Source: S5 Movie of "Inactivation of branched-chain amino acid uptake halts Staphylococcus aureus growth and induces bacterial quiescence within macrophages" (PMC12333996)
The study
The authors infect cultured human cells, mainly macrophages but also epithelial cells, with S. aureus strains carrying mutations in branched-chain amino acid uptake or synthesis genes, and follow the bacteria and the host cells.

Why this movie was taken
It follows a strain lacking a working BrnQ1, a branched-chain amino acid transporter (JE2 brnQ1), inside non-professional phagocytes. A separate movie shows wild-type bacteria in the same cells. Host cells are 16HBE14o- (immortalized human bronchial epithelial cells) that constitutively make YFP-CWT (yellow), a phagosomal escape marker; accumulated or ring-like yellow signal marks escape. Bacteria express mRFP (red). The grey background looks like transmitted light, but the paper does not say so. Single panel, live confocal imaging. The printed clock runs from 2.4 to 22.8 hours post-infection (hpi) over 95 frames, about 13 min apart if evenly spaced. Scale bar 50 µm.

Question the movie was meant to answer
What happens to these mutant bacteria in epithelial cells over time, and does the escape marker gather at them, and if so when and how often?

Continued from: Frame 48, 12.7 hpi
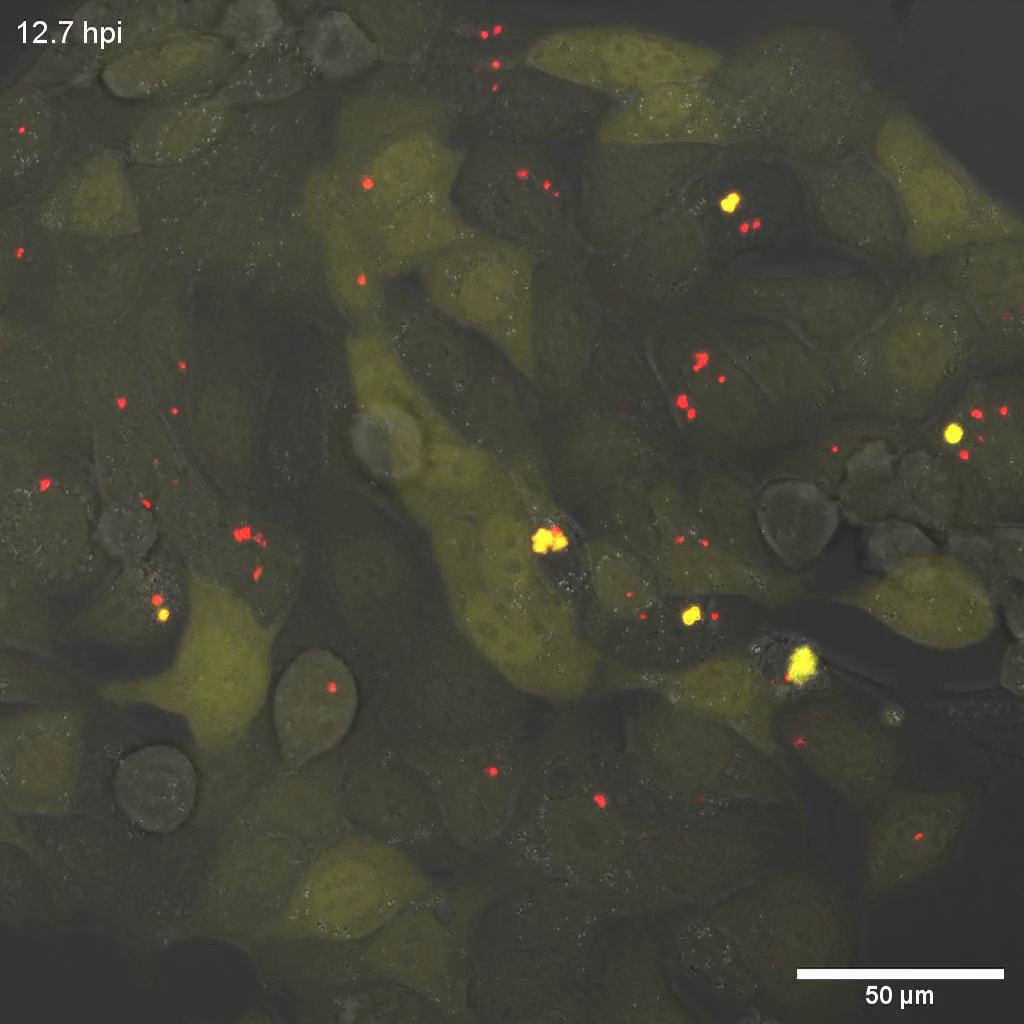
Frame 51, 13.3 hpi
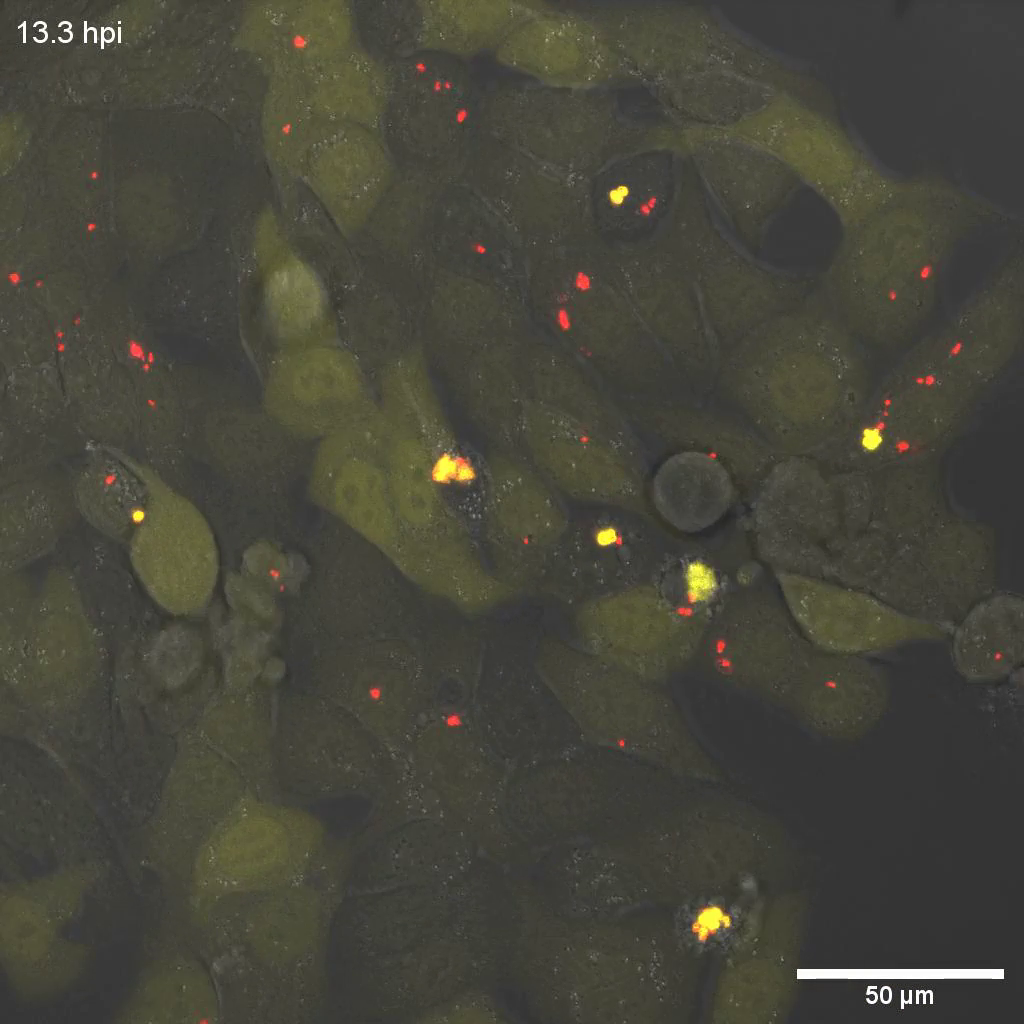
Bacteria lacking BrnQ1 now show one lasting late escape, and the largest escaped groups sit in hosts that look sick. The spot that gained YFP-CWT by 12.5 hpi stays marked through 13.3 hpi while its neighbour does not, which strengthens the case for rupture of a single vacuole. No other new onset is clear. One mRFP spot comes within about 3 µm of a marked focus yet stays unmarked, probably still behind its own membrane.

Escaped groups grow unequally. The central focus expands from about 44 to 54 µm² and the focus that recently entered from about 19 to 25 µm², while the grape-like focus does not grow and begins to dim. Its host is now a compact granular ball. Another large focus arrives already marked, also in granular surroundings, as at the central focus. This association strengthens the case for toxicity after escape, though it does not prove death. Several marked hosts have little diffuse YFP-CWT, perhaps because bacteria sequester it, or through low expression.

An egg-shaped cell carrying an unmarked spot becomes heavily blebbed by 13.3 hpi; division or death remains open. Lobed cells near another focus flatten, favouring mitotic exit.

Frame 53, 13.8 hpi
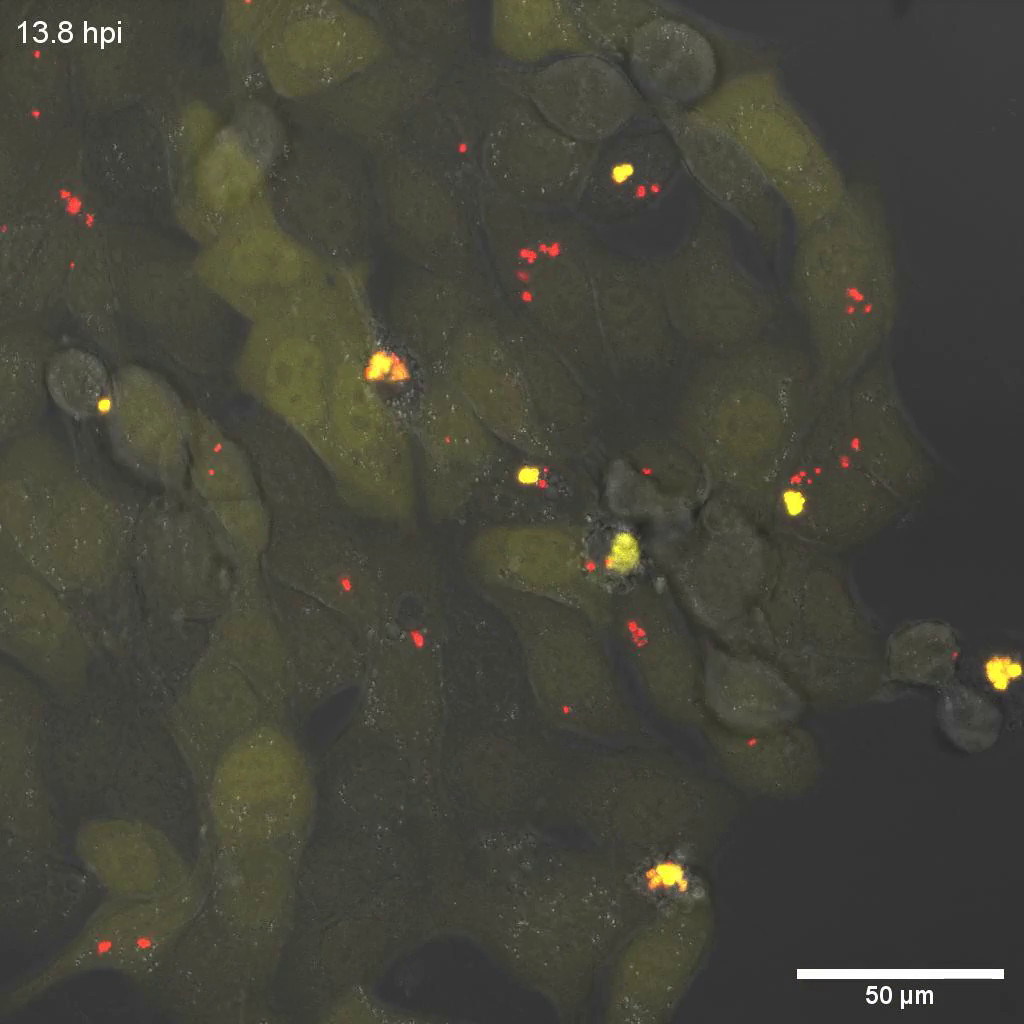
Most of this interval's rounding is mitosis, not toxicity, so the epithelium keeps dividing while carrying BrnQ1-deficient bacteria. The long-rounded cell beside the central marked focus constricts by 13.6 hpi and separates into lobes, favouring a delayed division. A second sphere, at the sheet's edge, becomes two cells by 13.8 hpi, and its single visible mRFP spot stays with one of them, unmarked. Bacteria are thus apparently inherited unevenly, which would dilute them across the population without escape. The heavily blebbed egg-shaped cell flattens with its two unmarked spots, so death now looks unlikely.

No new YFP-CWT recruitment is clear. The late escape marked since 12.5 hpi persists, while a host beside it rounds up, its fate open. A lobed, roughly 8 µm focus enters already marked. The other large foci barely change in size and remain in granular surroundings. The grape-like focus is now paler than the rest, and its mass shows YFP-CWT with hardly any mRFP beneath it, apart from small neighbouring spots. Its bacteria may be losing their contents while reporter stays on their walls, so escape need not favour the bacteria.

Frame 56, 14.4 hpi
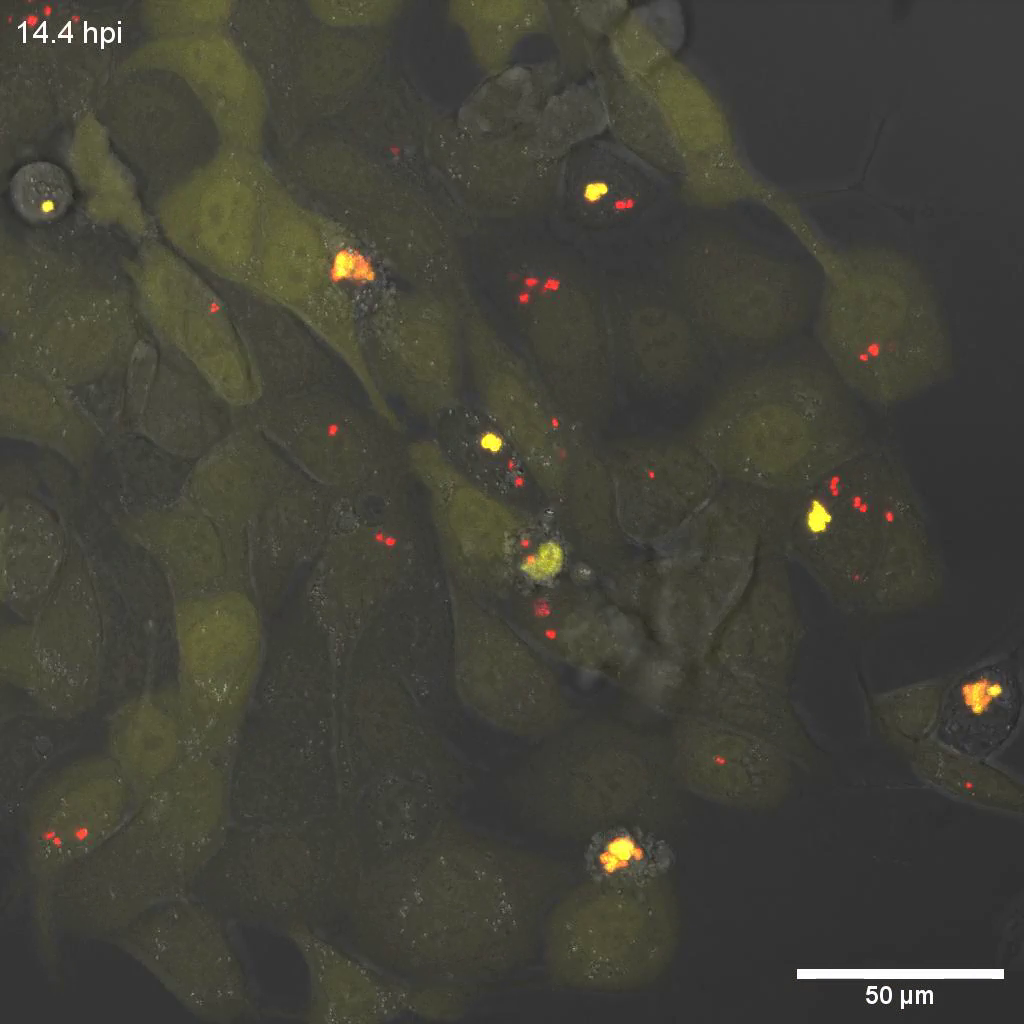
BrnQ1-deficient bacteria in one escaped group appear to be dying rather than growing, and no new escape is clear. The grape-like focus fades steadily and shows YFP-CWT with no detectable mRFP over its mass, although nearby mRFP spots and other foci stay bright. Bleaching or general defocus would not single it out. Loss of mRFP from dead or lysed bacteria whose walls still hold reporter is the likeliest reading; a reporter aggregate is possible.

Other groups fare differently. The focus beside which mRFP-only spots stay unmarked widens from about 25 to 31 µm², while the central focus changes little, at 55–58 µm². mRFP becomes more apparent against YFP-CWT in two large foci without rapid expansion, so reporter shortage or a changed optical plane is more likely there.

The late escape marked since 12.5 hpi persists, but now appears within a smooth sphere, so its own host has probably rounded up; mitosis, detachment or toxicity remain possible. In contrast, the large focus at the sheet's edge sits in a spread cell with granular, reporter-poor cytoplasm. The divided cell beside it respreads as two daughters, one visibly carrying the unmarked spot, confirming mitosis. Two other rounded cells become lobed, probably dividing.

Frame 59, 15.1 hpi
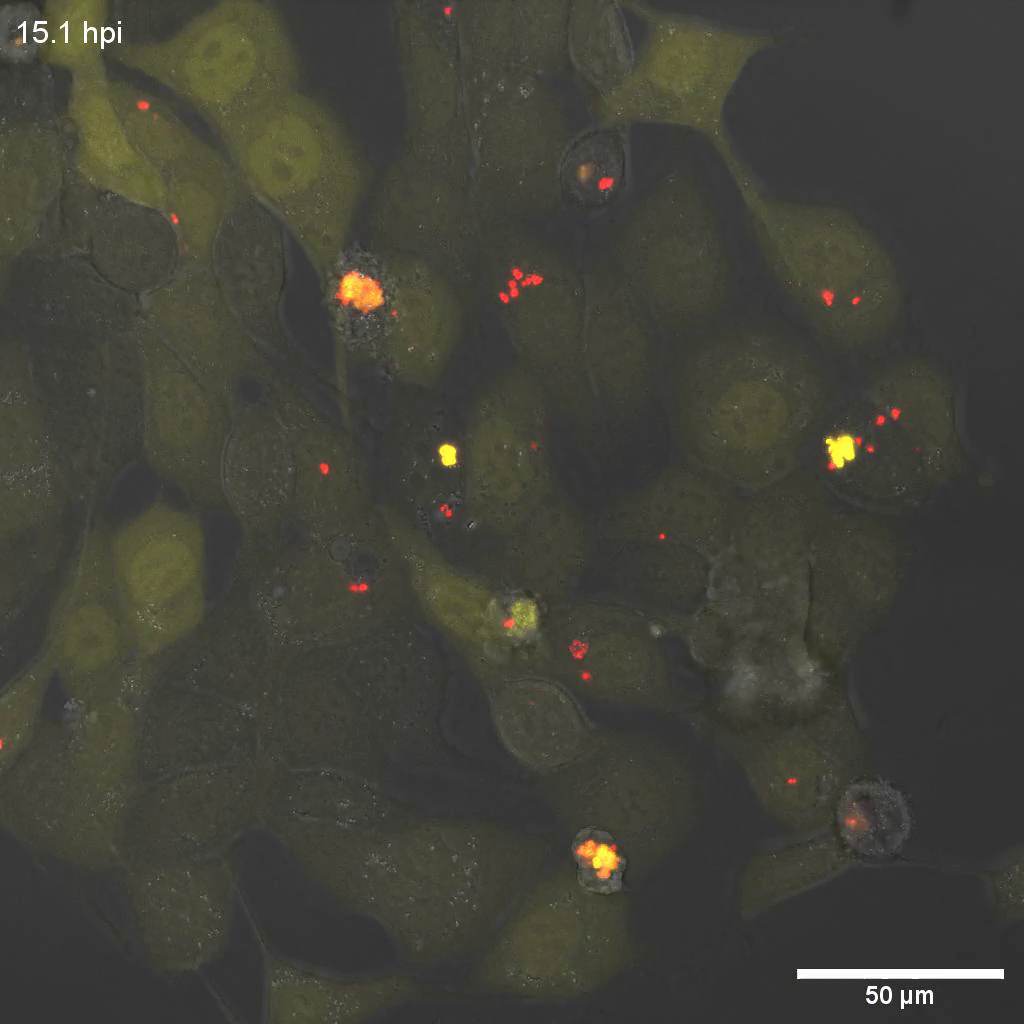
Hosts carrying escaped BrnQ1-deficient bacteria are now losing their spread shape, strengthening the link between escape and host damage. The granular cell at the sheet's edge narrows, becomes oval by 14.9 hpi and is a sphere about 17 µm across by 15.1 hpi. A second marked host, near the top of the island, shrinks in parallel to a rounded body, and the granular host at the lower edge draws in tightly around its bacteria. Toxin damage is a plausible cause, but mitosis or detachment remains possible and no lysis is visible.

In the first two, YFP-CWT and mRFP dim together, probably because rounding lifts bacteria out of the optical plane. The grape-like focus is different: it had already lost mRFP, and now its YFP-CWT breaks up and fades as its host contracts, fitting disintegration of dead bacteria.

Elsewhere escaped bacteria grow. The central focus expands from about 58 to 78 µm² in an increasingly granular host, and the marked focus beside the gap from about 31 to 50 µm² in a host that is still spread, so growth can precede collapse.

No new escape is clear. One mRFP-only group resolves from about four to seven spots while its total area hardly changes, favouring clump loosening over division.

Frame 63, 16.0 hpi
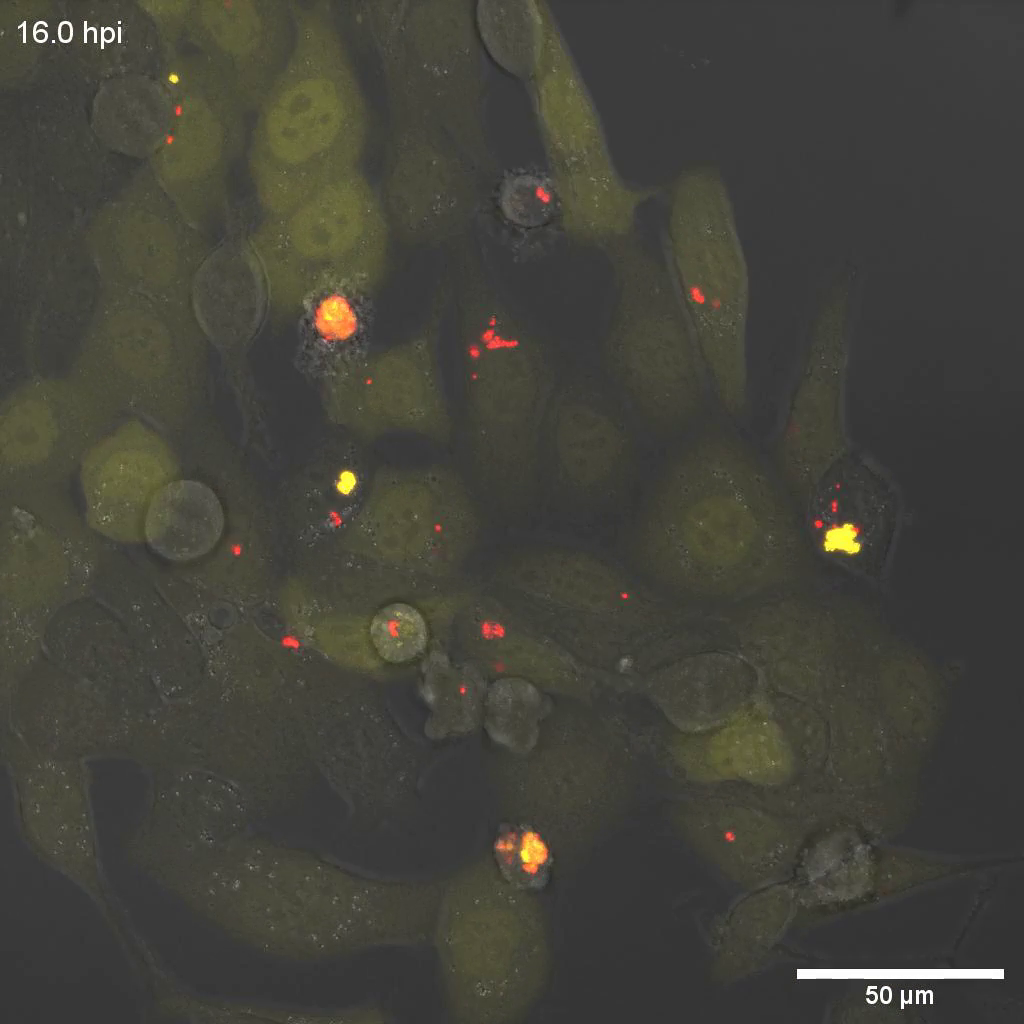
BrnQ1-deficient bacteria show one convincing new late escape, while several hosts of escaped groups deteriorate. In a moderately reporter-expressing cell carrying a few mRFP-only spots, one gains YFP-CWT by 15.5 hpi and brightens through 16.0 hpi; its neighbours stay unmarked. The progressive rise supports rupture of a single vacuole.

The collapsed hosts at the island's top and lower edge neither divide nor respread. The former now sits in granular material and the latter is irregular and coarse, making mitosis less likely and death with membrane breakdown more plausible, though lysis is not directly seen. mRFP fades in the latter, perhaps through lifting out of focus.

The host of the grape-like focus is now a sphere only about 14 µm across, smaller than the nearby mitotic sphere, and the focus itself is gone by 15.5 hpi. Fine YFP-CWT speckle and a few mRFP spots are all that remain, so host shrinkage seems to accompany loss of this bacterial group; rounding may also hide some of it. The central focus holds at about 80 µm².

The mitotic sphere divides by 16.0 hpi, leaving its visible unmarked bacterium with one daughter. The mRFP-only group that had spread into seven spots reclumps, favouring rearrangement over growth.

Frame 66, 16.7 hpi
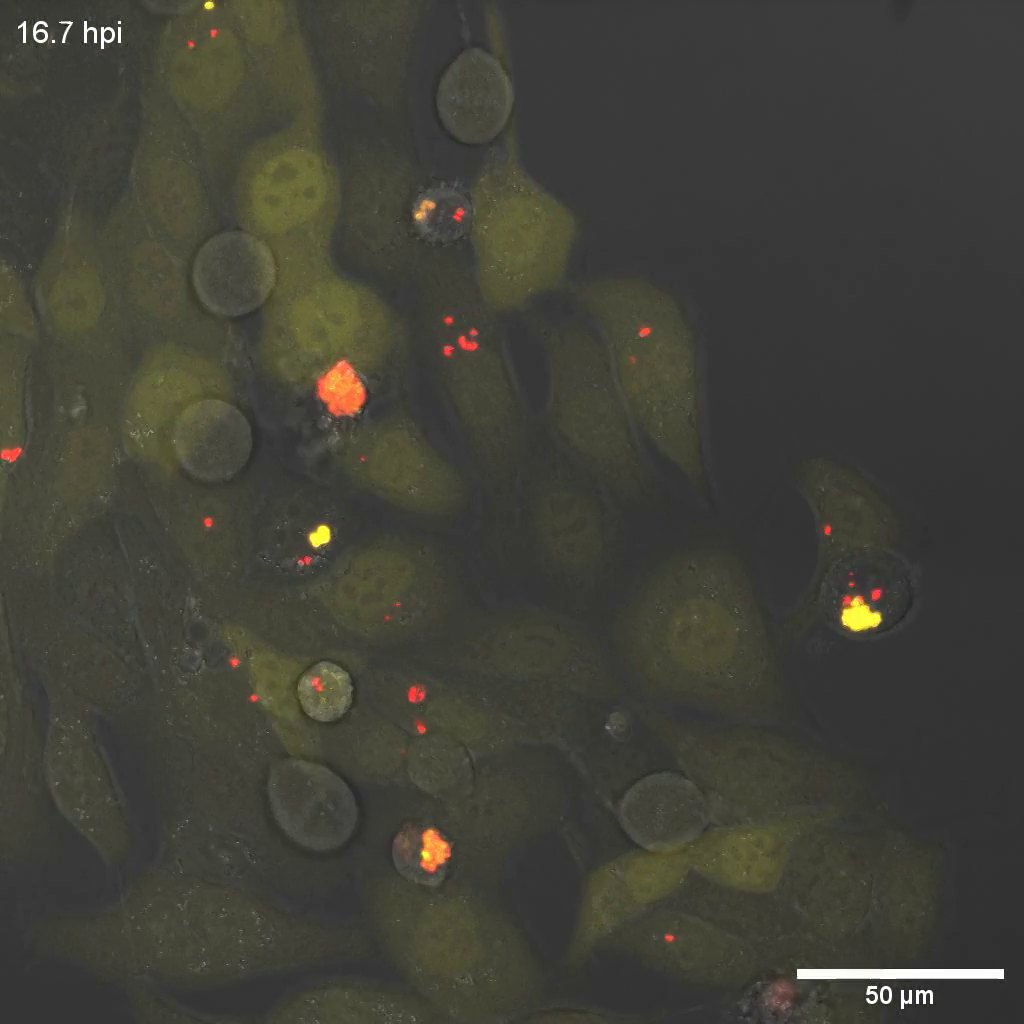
Escaped BrnQ1-deficient bacteria seem to be outlasting their hosts, while no convincing new escape occurs. In the granular host below the bright reporter-expressing pair, the bacterial mass goes from about 10–11 to 12–14 µm, its outline turns ragged and the surrounding host material shrinks away. This fits host breakdown, with slow growth or clump loosening; mRFP gaining over YFP-CWT suggests that a dying host no longer supplies enough reporter.

At the collapsed host near the island's top, a YFP-CWT-marked group reappears by 16.4 hpi opposite an mRFP-only one. Marked bacteria were there earlier, so this is probably a return to focus. Faint mRFP also returns in the lower-edge remnant, again favouring lost focus over bacterial loss. The large sheet-edge focus now has a rounded host, about 20 µm across.

The 15.5 hpi escape keeps its marker, beside unmarked neighbours. Uninfected-looking cells still round up smoothly, probably for mitosis, and the lobed pair flattens. The mRFP-only group disperses again without clear growth.

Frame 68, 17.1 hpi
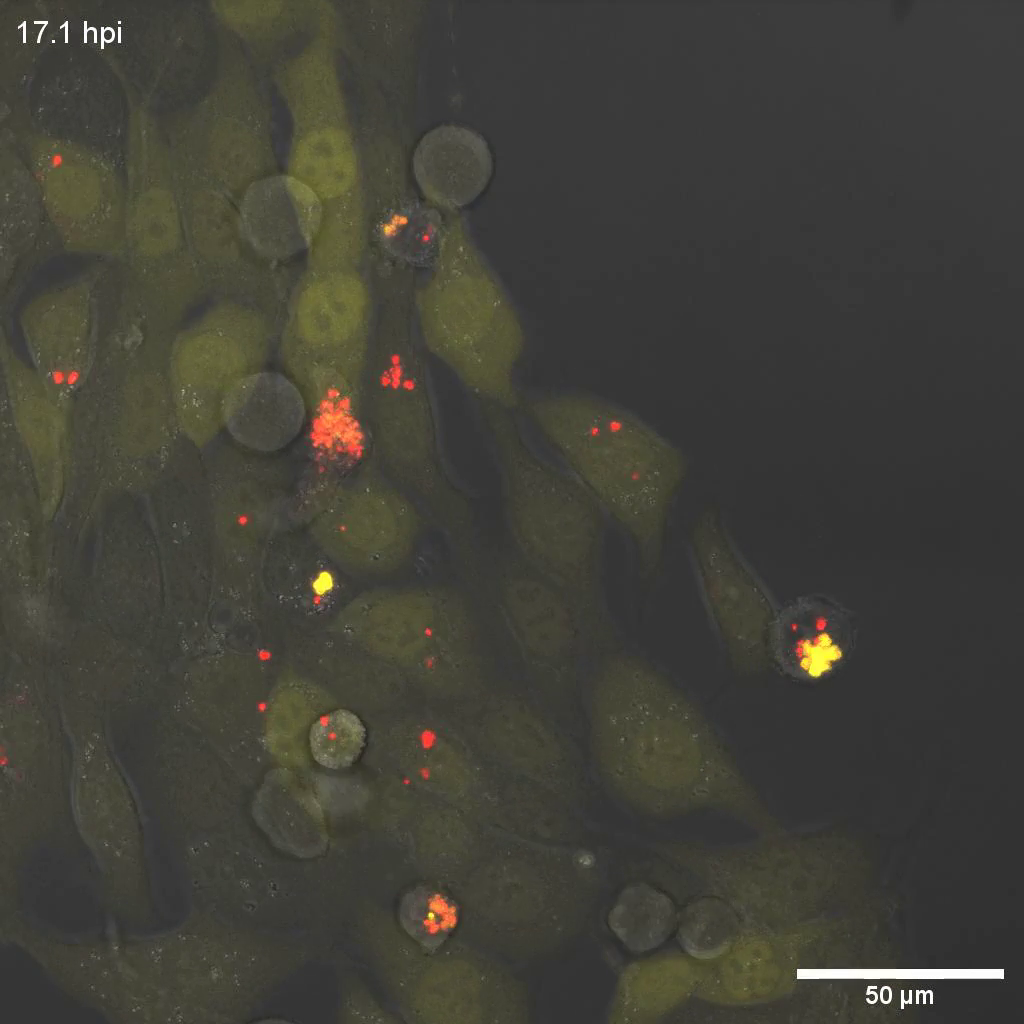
The host below the bright reporter-expressing pair is probably breaking down and releasing its hold on escaped BrnQ1-deficient bacteria. Their compact mass loosens progressively into grains, probably cocci or small clumps, and lengthens from about 14 to 20 µm, with a faint mRFP haze trailing into the host remnant. Such fast spreading in under half an hour points mainly to dispersal, though growth may have built the mass earlier. mRFP gains further over YFP-CWT, as expected if reporter supply is failing or soluble reporter leaks away; direct lysis remains unseen.

The shrunken host lower in the island shows a milder version, its bacteria separating into lobes around one still brightly marked spot. The sheet-edge host stays rounded without dividing, making mitosis less likely; its mRFP-only bacteria remain unmarked beside the YFP-CWT-labelled clump.

No new escape is clear. Scattered mRFP-only bacteria regroup without evident growth, while two rounded cells without visible bacteria each become a pair, so division continues alongside damage to infected hosts.

